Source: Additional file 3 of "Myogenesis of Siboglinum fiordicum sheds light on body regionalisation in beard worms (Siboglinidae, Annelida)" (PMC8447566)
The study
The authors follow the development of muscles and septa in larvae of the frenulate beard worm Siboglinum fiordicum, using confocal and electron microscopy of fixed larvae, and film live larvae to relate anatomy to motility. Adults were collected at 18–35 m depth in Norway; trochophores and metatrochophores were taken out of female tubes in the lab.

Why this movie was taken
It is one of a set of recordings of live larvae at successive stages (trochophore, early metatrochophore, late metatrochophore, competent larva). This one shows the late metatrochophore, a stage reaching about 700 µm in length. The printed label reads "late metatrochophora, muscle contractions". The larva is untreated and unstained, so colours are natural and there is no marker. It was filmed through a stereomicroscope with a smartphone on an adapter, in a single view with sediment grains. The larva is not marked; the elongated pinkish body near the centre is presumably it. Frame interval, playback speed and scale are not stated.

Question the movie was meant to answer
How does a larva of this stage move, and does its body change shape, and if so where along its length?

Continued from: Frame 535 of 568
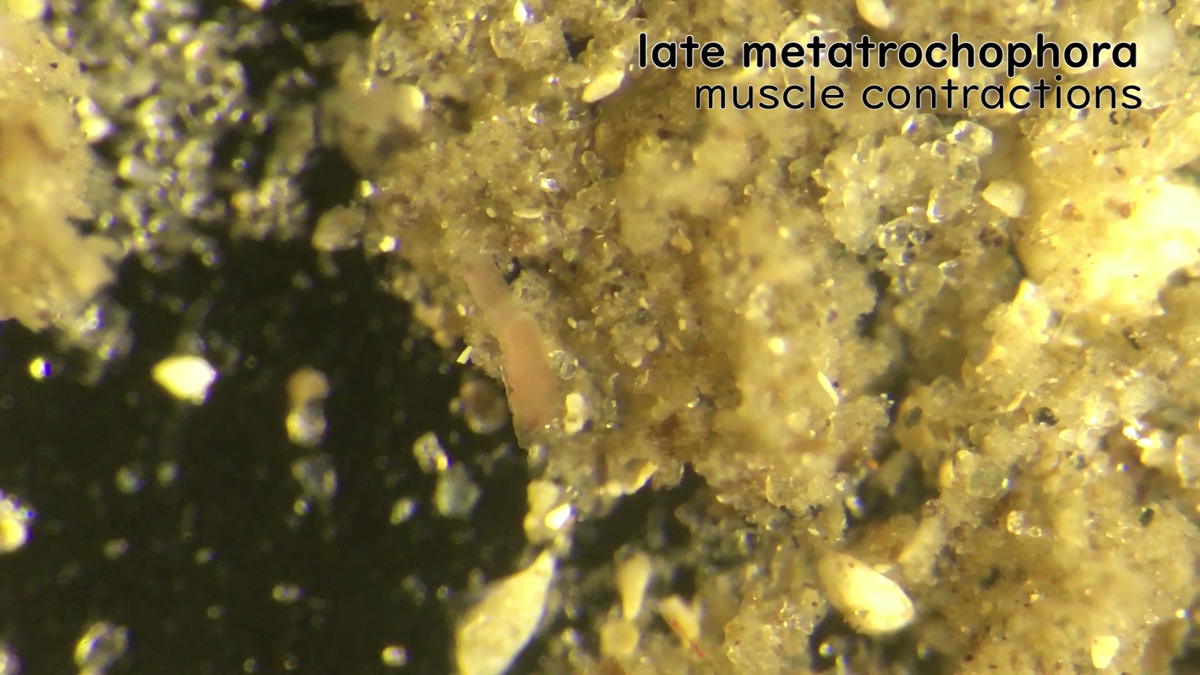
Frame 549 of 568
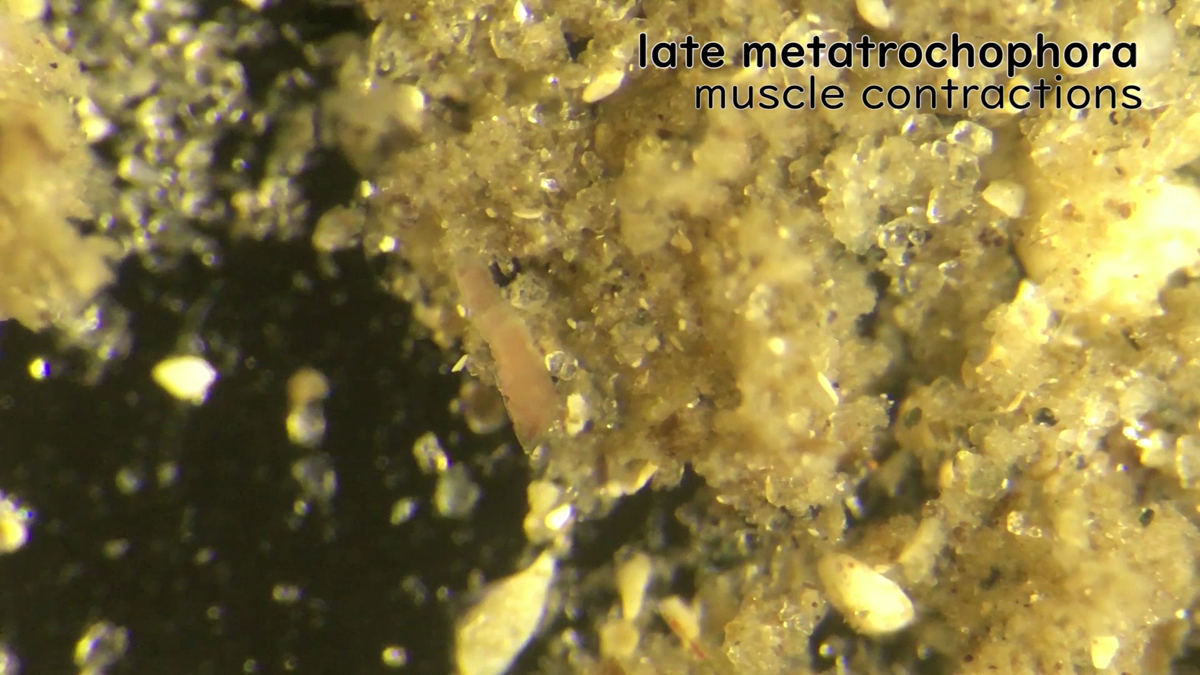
The larva finishes unbending and draws the stout region out further. The slender end continues the slight swing toward the water noted earlier, then the mid-body follows it and the tip of the stout end shifts toward the sediment, opening the angle at the border. So that first swing did not grow into a new bend. Longitudinal muscle on the water-facing side of the joint has probably relaxed, with help from the opposite flank or recoil. The gradual pace does not separate these.

The stout region slims while its taper reaches slightly outward, again fitting circular squeezing. The slender region looks a little shorter and thicker, so the step in width softens; local longitudinal contraction, fluid shifting from the stout region or a roll could do this. The mid-body uncovers the sediment-side grain and tips the small grain outward. A pale zone still separates the two regions, supporting lasting anatomy there. Net travel remains slight.

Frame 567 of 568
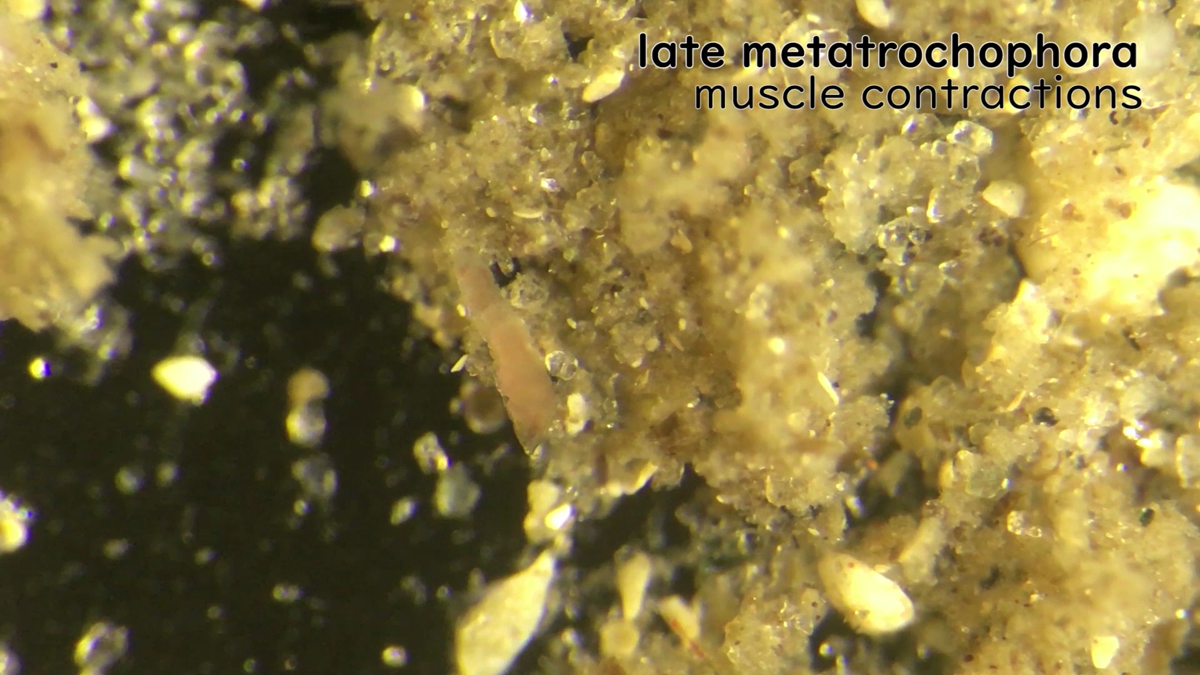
The larva now stays nearly still in its extended posture. Its tips keep their positions, and the stout region only eases slightly further toward the water, tipping the small grain a little more. Muscle tension is probably close to balanced between the flanks. The body could be held straight by low, even tone and internal pressure or simply be relaxed, and its outline cannot tell these apart. The step in width and the pale zone persist while little is moving, which fits lasting regional anatomy better than a passing constriction.

Taken together, the movie shows a larva that bends to alternate sides, often near the border between its regions, and lengthens and shortens most visibly in its stout region. These movements shift grains but barely move the larva, so muscle here changes posture without clear locomotion. Which end is the head, and whether the septum lies at that border, remain unresolved.

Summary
The larva works as a muscular, fluid-filled body. Larvae of this species have longitudinal and circular body-wall muscles and a muscular first septum before they become competent (PMC9613708). Probably, one-sided longitudinal contraction bends the body, two-sided contraction shortens and thickens it, and circular squeezing slims and lengthens it. Elastic recoil or slight rolls may contribute.

The larva extended by frame 107, bent toward the water by 135, straightened by 157 and curved toward the sediment by 171. It reversed repeatedly: toward the water by 219, deepening to about 235, toward the sediment by 287, and back toward the water between 295 and 321. Swings past straight favour active muscle over recoil alone. It held nearly straight for much of frames 321–369, shortened and re-extended between about 355 and 365, and only then bent toward the water. It shortened again without a strong bend by 411, then lengthened and curved toward the sediment by 437. A last bend toward the water, with shortening, began by 475 and was held from about 480 to 511. The larva then re-extended through 535–549 and was almost still by 567. Grains shifted beside it, but it barely travelled: between similar straight postures its centre moved by only a few per cent of its length.

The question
The movie answers this partly. The larva moves by bending to alternate sides and by shortening and lengthening, with little net travel. Its shape clearly changes: it curves toward the sediment at 171, 287 and 437, and toward the water at 135, 219, 369 and 475. The strongest bends either way reach about 40° between the two regions. Bends toward the water centre near the border between slender and stout regions, where nearly all the angle forms within about the second quarter of the body from the slender tip and just beyond it, whereas the curve at 437 spreads across both. Length and width change most visibly in the stout region (359, 411, 437, 475, 535), whose translucent tip is drawn in and pushed out, although the slender region also thickens (437) and thins (467). I could not identify the septum, individual muscles or cilia. The head is also unresolved: in the companion recording of early metatrochophores, swimming larvae lead with a blunt end bearing a lobe set off by a line, but here the stout end and the line-bounded lobe are at opposite ends. These regions therefore cannot be assigned to anterior and posterior. Without scale or playback speed, rates remain unknown.

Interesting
First, shortening, lengthening and bending can be separated. The larva shortens and recovers while nearly straight (355–365, 411–427), and its stout end lengthens while a bend is still held (227–247, 487–511). The slender region stays narrow while the stout one shortens (411, 475), yet thickens as the stout one slims (437). This could mean separate muscle control of flanks and regions, or limited fluid exchange across a partition. I am fairly sure of the shapes, unsure of the cause. Tracking regional volumes in two views, then fixing and staining the same larva, would test it.

Second, a dark mark on the stout region's water-facing flank stays visible in bends to both sides (135, 171, 287, 437), lying slightly inside the outline in bends toward the water and at the edge in the opposite curve. It is hidden when the body shortens (357–363, 411) and returns as it re-extends. The larva probably rolls slightly toward the viewer in water-facing bends, and folds or rolls that flank out of view when it shortens. The mark may be pigment, a chaeta or attached debris. My confidence is moderate for the pattern, low for the cause; higher magnification and a second view would decide.

Third, bends are often held, then quickly released or reversed (163–203, 235–271), though some peak only briefly (about 300 and 373). This could reflect neural alternation between flanks, or bracing against grains. I am fairly sure of the pattern, not its origin. Timed filming without sediment, before and after reversible muscle relaxation, would separate active control from recoil and bracing.

